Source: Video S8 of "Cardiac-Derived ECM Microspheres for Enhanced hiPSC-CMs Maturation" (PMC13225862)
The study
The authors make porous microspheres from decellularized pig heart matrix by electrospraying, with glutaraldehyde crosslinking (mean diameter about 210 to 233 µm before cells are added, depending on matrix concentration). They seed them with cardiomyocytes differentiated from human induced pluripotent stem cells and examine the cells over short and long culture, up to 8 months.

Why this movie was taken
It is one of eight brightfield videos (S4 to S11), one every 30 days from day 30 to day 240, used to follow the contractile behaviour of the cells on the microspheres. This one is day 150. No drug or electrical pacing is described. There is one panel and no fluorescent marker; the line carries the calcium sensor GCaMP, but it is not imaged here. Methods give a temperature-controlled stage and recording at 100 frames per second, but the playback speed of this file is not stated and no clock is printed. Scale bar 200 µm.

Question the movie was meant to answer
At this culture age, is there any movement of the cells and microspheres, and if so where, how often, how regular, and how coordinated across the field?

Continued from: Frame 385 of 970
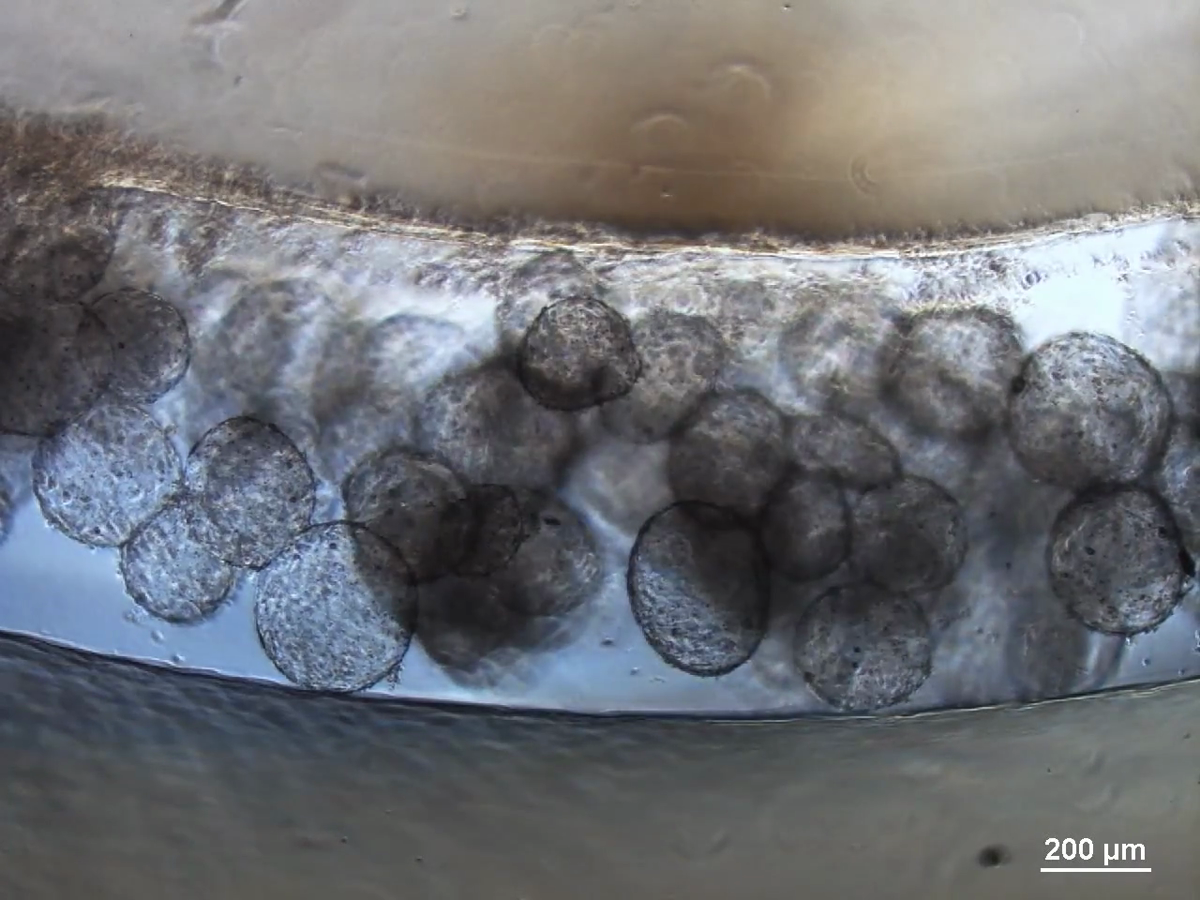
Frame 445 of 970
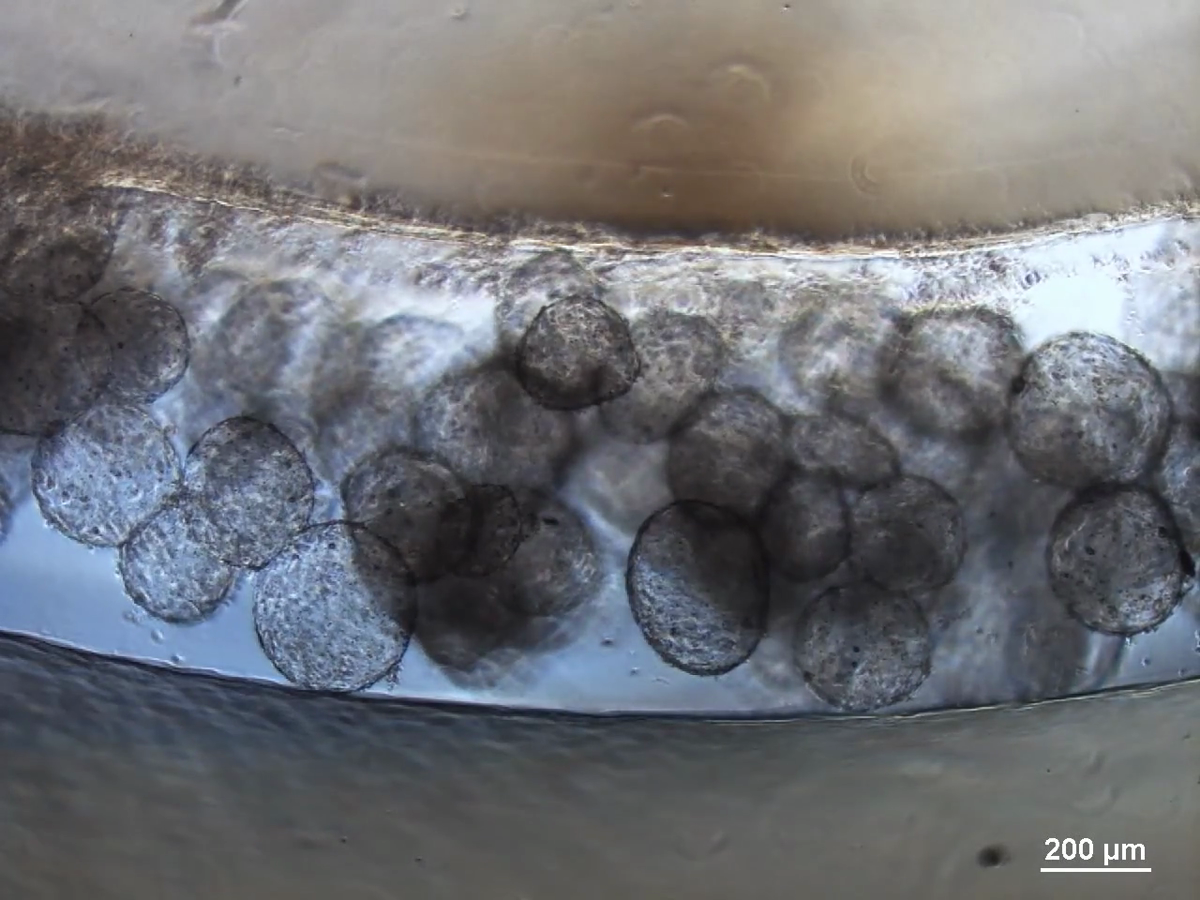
The central cardiomyocytes fire two strong, very brief beats, near frames 395 and 423, then stay relaxed. In the second, the small upper bead is home at 419, about 40 to 50 µm inward at 421 while still being pulled, near its furthest at 423 and within a few µm of home by 425. The large oval bead is only about 22 µm out at 421 but nearly 60 µm at 423, again lagging the upper bead. The small lower-cluster bead moves upward and the speckled bead beside it shifts with the pull. The bead behind the upper one is exposed and follows by only part of the stroke.

The far-right pair follows each beat by about two frames, strongly at 397, with the lower bead moving more than 20 µm, and weakly at 425. One-to-one coupling led by the centre therefore persists, although the strength of the right-hand response varies.

Central intervals are about 26 and 27 frames, close to the preceding ones, so the rhythm is steady here. Some variation is expected of spontaneous pacemaking, where the depolarization rate fluctuates.

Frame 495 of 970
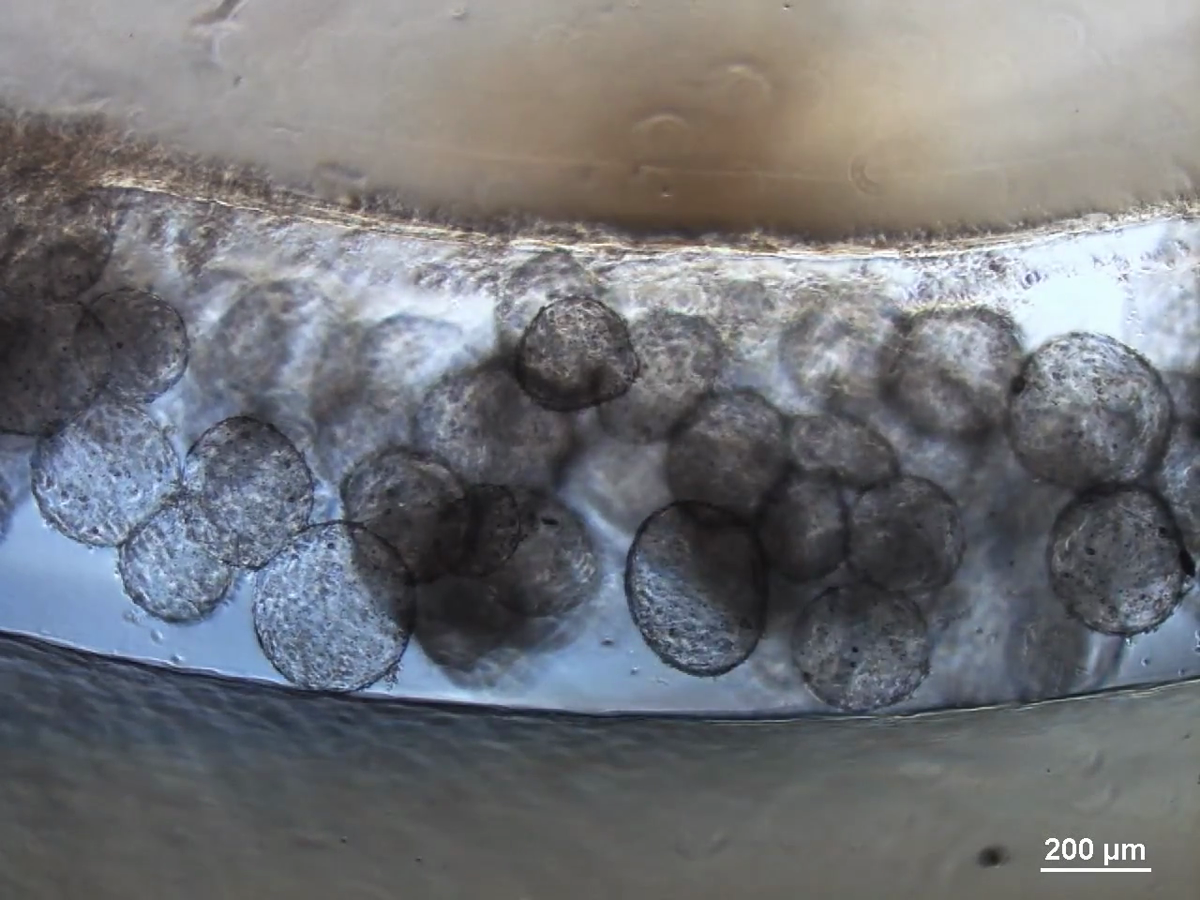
One-to-one following breaks down: the far-right cardiomyocytes now fire before the centre. Their beads are pulled about 10 to 15 µm at frame 451, while the central beads are at rest, and return as the centre contracts near 455. The right fires alone again near 475, and the centre follows near 480. Neither central beat evokes another right-hand contraction, as expected if those cells are still refractory three to five frames after their own beat.

The central stroke is undiminished: at 455 the large oval bead reaches about 63 µm and the upper bead about 90 µm. At 481 the upper bead is only 15 to 20 µm inward because it is already relaxing, and it is home by 485 and quiet through 495.

The central interval before 455 is long, about 32 frames, and the next is short, about 25, whereas the right-hand intervals are about 27 and 23. A late central beat probably allowed the right-hand pacemaker to reach threshold first. The central average rate remains stable despite this beat-to-beat jitter.

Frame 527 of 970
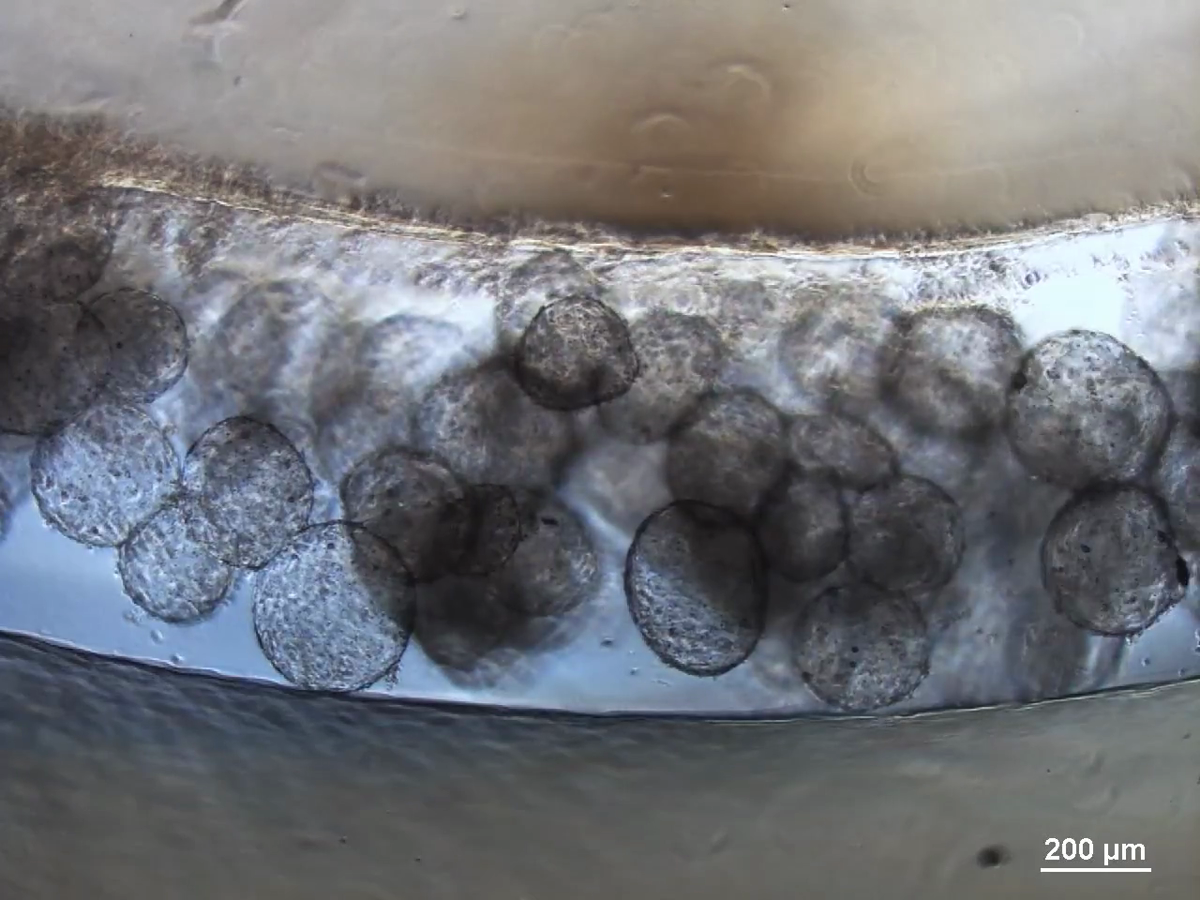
The far-right cardiomyocytes continue to fire ahead of the centre. They contract weakly near frame 500, pulling the lower bead about 8 to 9 µm, while the central beads are at rest. At 527 they begin another pull, with the lower bead about 7 µm inward and the central beads still home.

Between these, the centre delivers a full beat near 507. The large oval bead swings about 62 µm and the small upper bead about 90 µm; by 509 both are within about 10 µm of home, and by 511 almost fully back. The far-right pair moves hardly at all during this beat, some seven or eight frames after its own, so it is still refractory or shielded from the central pull. That absence also shows how little of its motion is passive dragging.

The central interval is about 28 frames and the right-hand ones about 25 to 29, so the lead changes from beat to beat instead of staying fixed. This fits two pacemakers drifting past each other better than one wave conducted from the right.

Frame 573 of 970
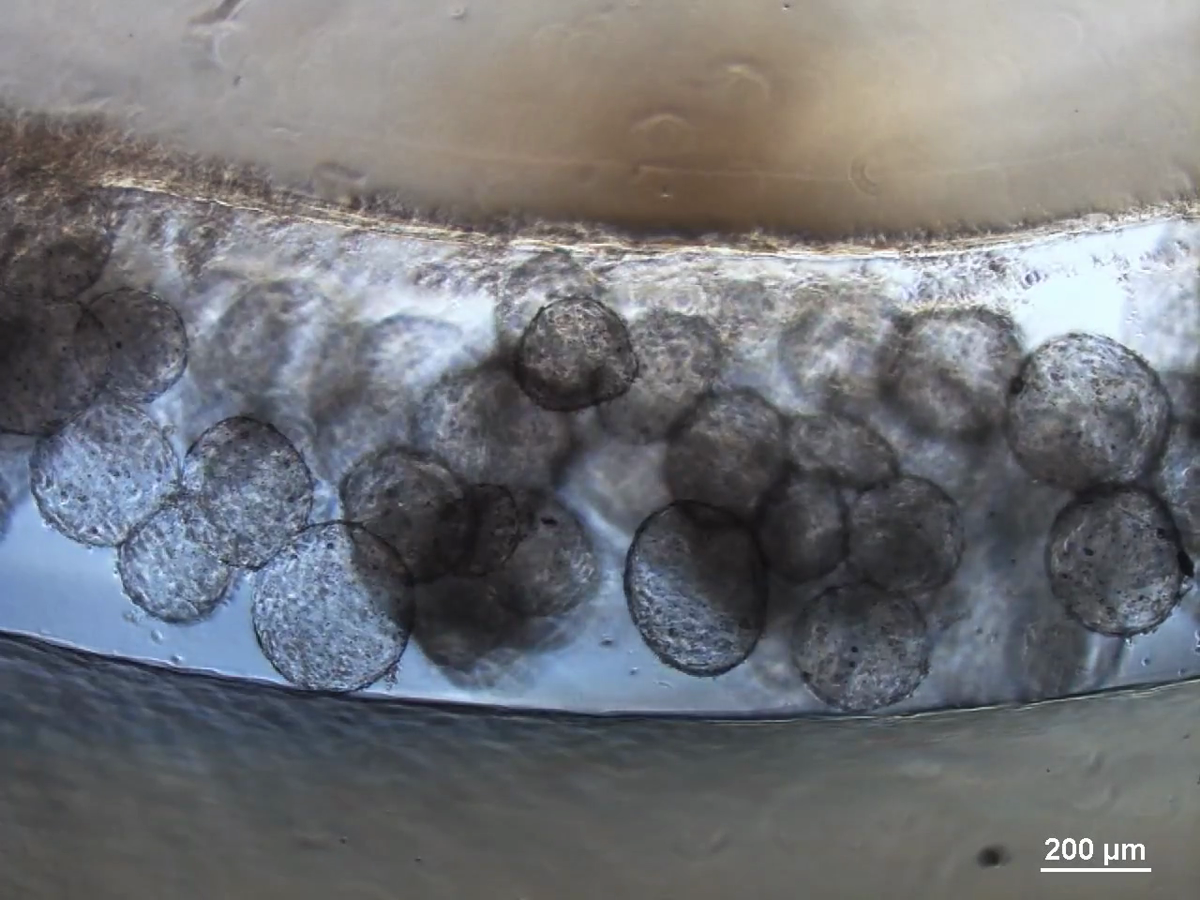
The far-right cardiomyocytes fire first and the centre second, twice. The right-hand pair is at its furthest, about 13 µm inward, at frame 529, and the centre contracts near 533. The right fires again near 554, by about 8 µm, and the centre follows near 558. The lead is about four to five frames each time, but it was seven or eight at the beat near 507, so a fixed conduction delay from right to centre is unlikely. Neither central beat evokes a second right-hand response, in keeping with refractoriness.

In the later central beat the small upper bead is home through 555, about 65 to 75 µm inward at 559 and home by 563. The large oval bead swings up to about 47 µm in that sample, and the small lower-cluster bead shifts slightly upward. The stroke agrees with earlier ones caught off-peak, so there is no weakening.

Central intervals are about 25 and 26 frames and the right-hand one about 24 to 25, so the two rhythms are close enough to keep the same order for several beats.

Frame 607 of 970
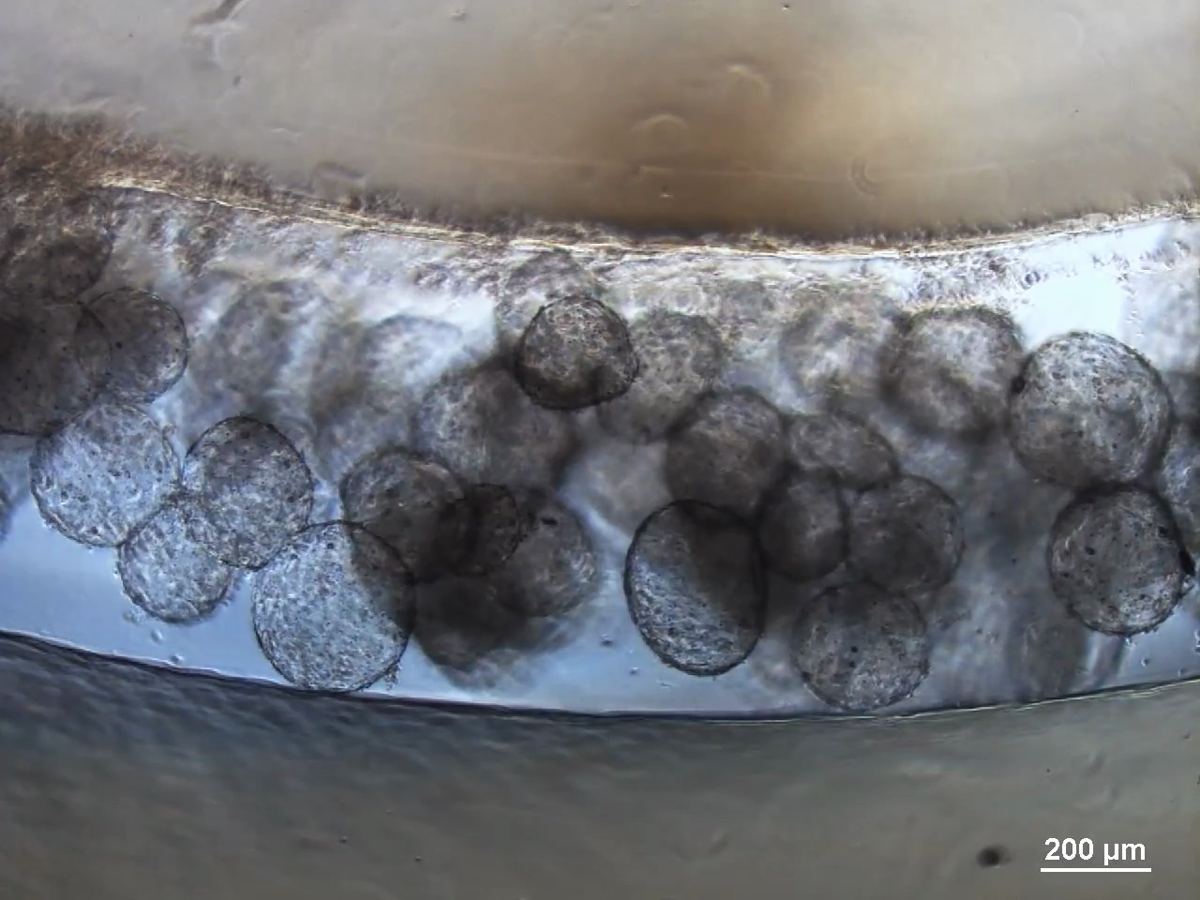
The two rhythms are drifting apart. The far-right cardiomyocytes pull their beads about 9 to 10 µm near frame 578 and again, by about 12 µm, near 601, while the central beads are at rest. Between them the centre fires once, near 587. The right now leads by about eight frames instead of the four or five of the preceding beats, because its interval is only about 22 to 25 frames while the central one is 28. Independent pacemakers would behave this way; one conducted beat would not.

In the central beat the small upper bead is home at 583, about 40 µm inward and still moving at 585, close to its full 90 µm at 587, and nearly home by 589. The large oval bead goes from about 21 to 58 µm over the same samples, while the small lower-cluster bead moves upward, so the tissue repeats its shared pull. The far-right pair does not contract again after it, some eight frames after its own beat.

The central tissue is relaxed at 607. From the beat near 370, eight cycles average about 27 frames, a stable pace with modest jitter.

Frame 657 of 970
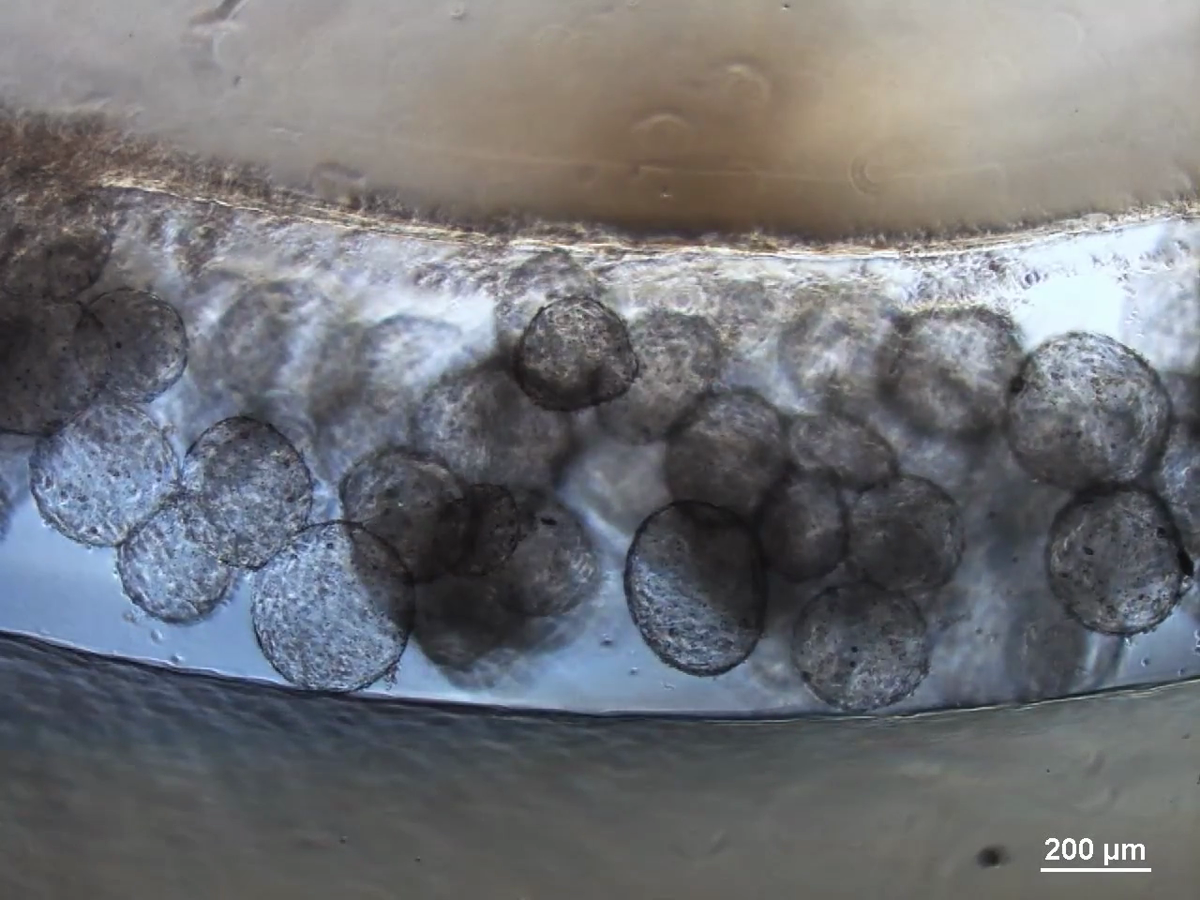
The centre regains control of the far right. It fires near frames 616 and 642, and the right-hand pair contracts about three frames after each, by 12 to 18 µm, at 619 and 645. The right side had last fired alone near 601, some 15 frames before the first of these beats, so its cells had time to recover and could be activated from the centre. When the gap was eight frames or less, as at 507, 558 and 587, no response came. This is the behaviour expected of excitable tissue with a refractory period.

In the second beat the small upper bead is home through 639, roughly 90 to 95 µm inward from 641 to 643, within a few µm of home by 647 and quiet through 657. The large oval bead moves 63 µm, as in every beat sampled near its peak, so strength has not changed and there is no fatigue. The upper bead's right-hand neighbour follows by less, while the small lower-cluster bead moves upward. Beads converging from opposite sides point to shortening of tissue between them, probably cells spanning the gap, rather than fluid sweeping everything one way.

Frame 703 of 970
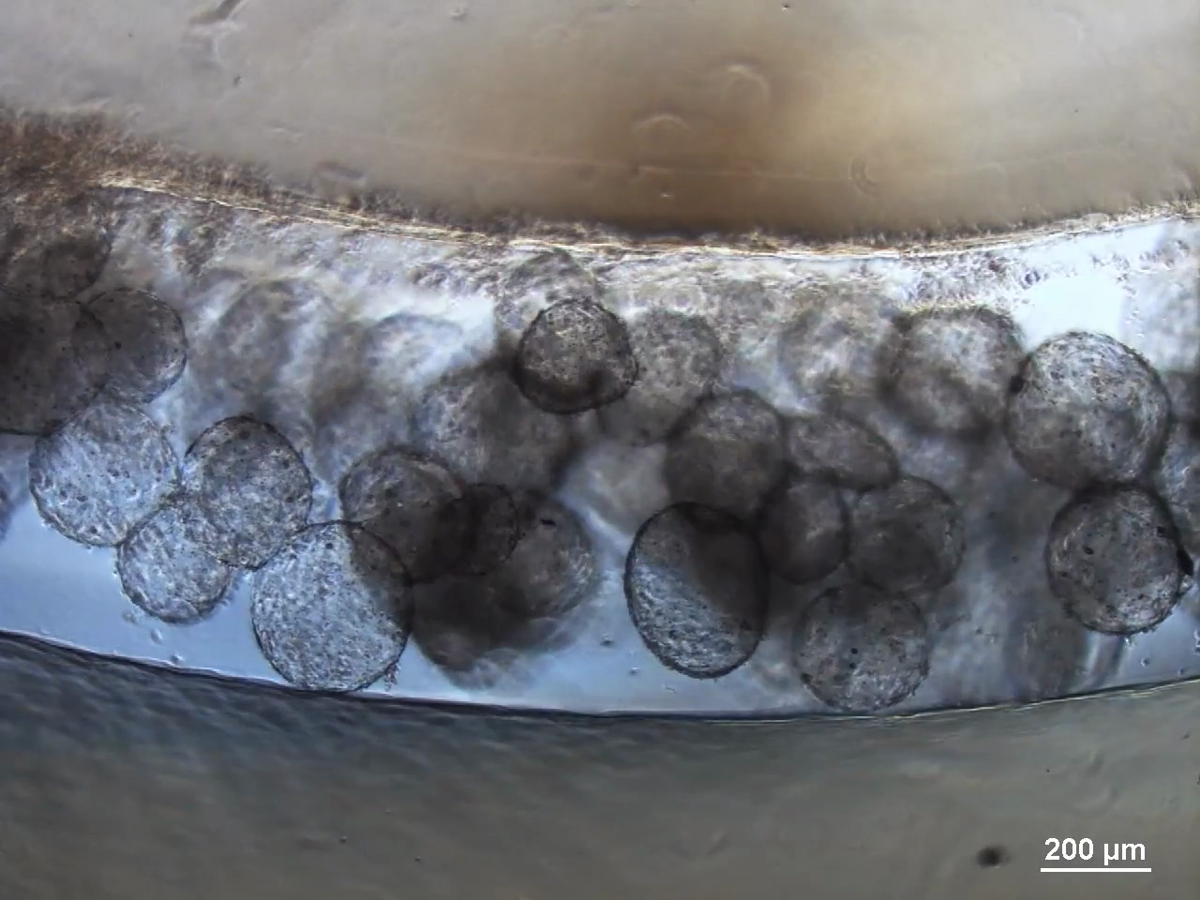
The central cardiomyocytes fire two full beats, near frames 673 and 700, and this time the far right contracts almost simultaneously. Near 673 the two regions shorten together. Before 700 the right moves first: the lower right-hand bead is about 8 to 9 µm inward at 697, with the central beads still at rest, although both are contracted at 699. A lead this short, of about a frame, leaves no time for the centre to have triggered the right, so the right-hand pacemaker probably reached threshold just before central activation arrived.

The small upper bead is at rest from 679 through 697, lies about 95 µm inward at 699 and is within a few µm of home by 703. The large oval bead swings about 65 µm the same way while the small lower-cluster bead moves upward. Shortening thus develops within two frames, and relaxation is nearly complete within the next four.

Central intervals are about 30 and 27 frames, close to the running average, so spontaneous pacemaking continues with modest jitter.

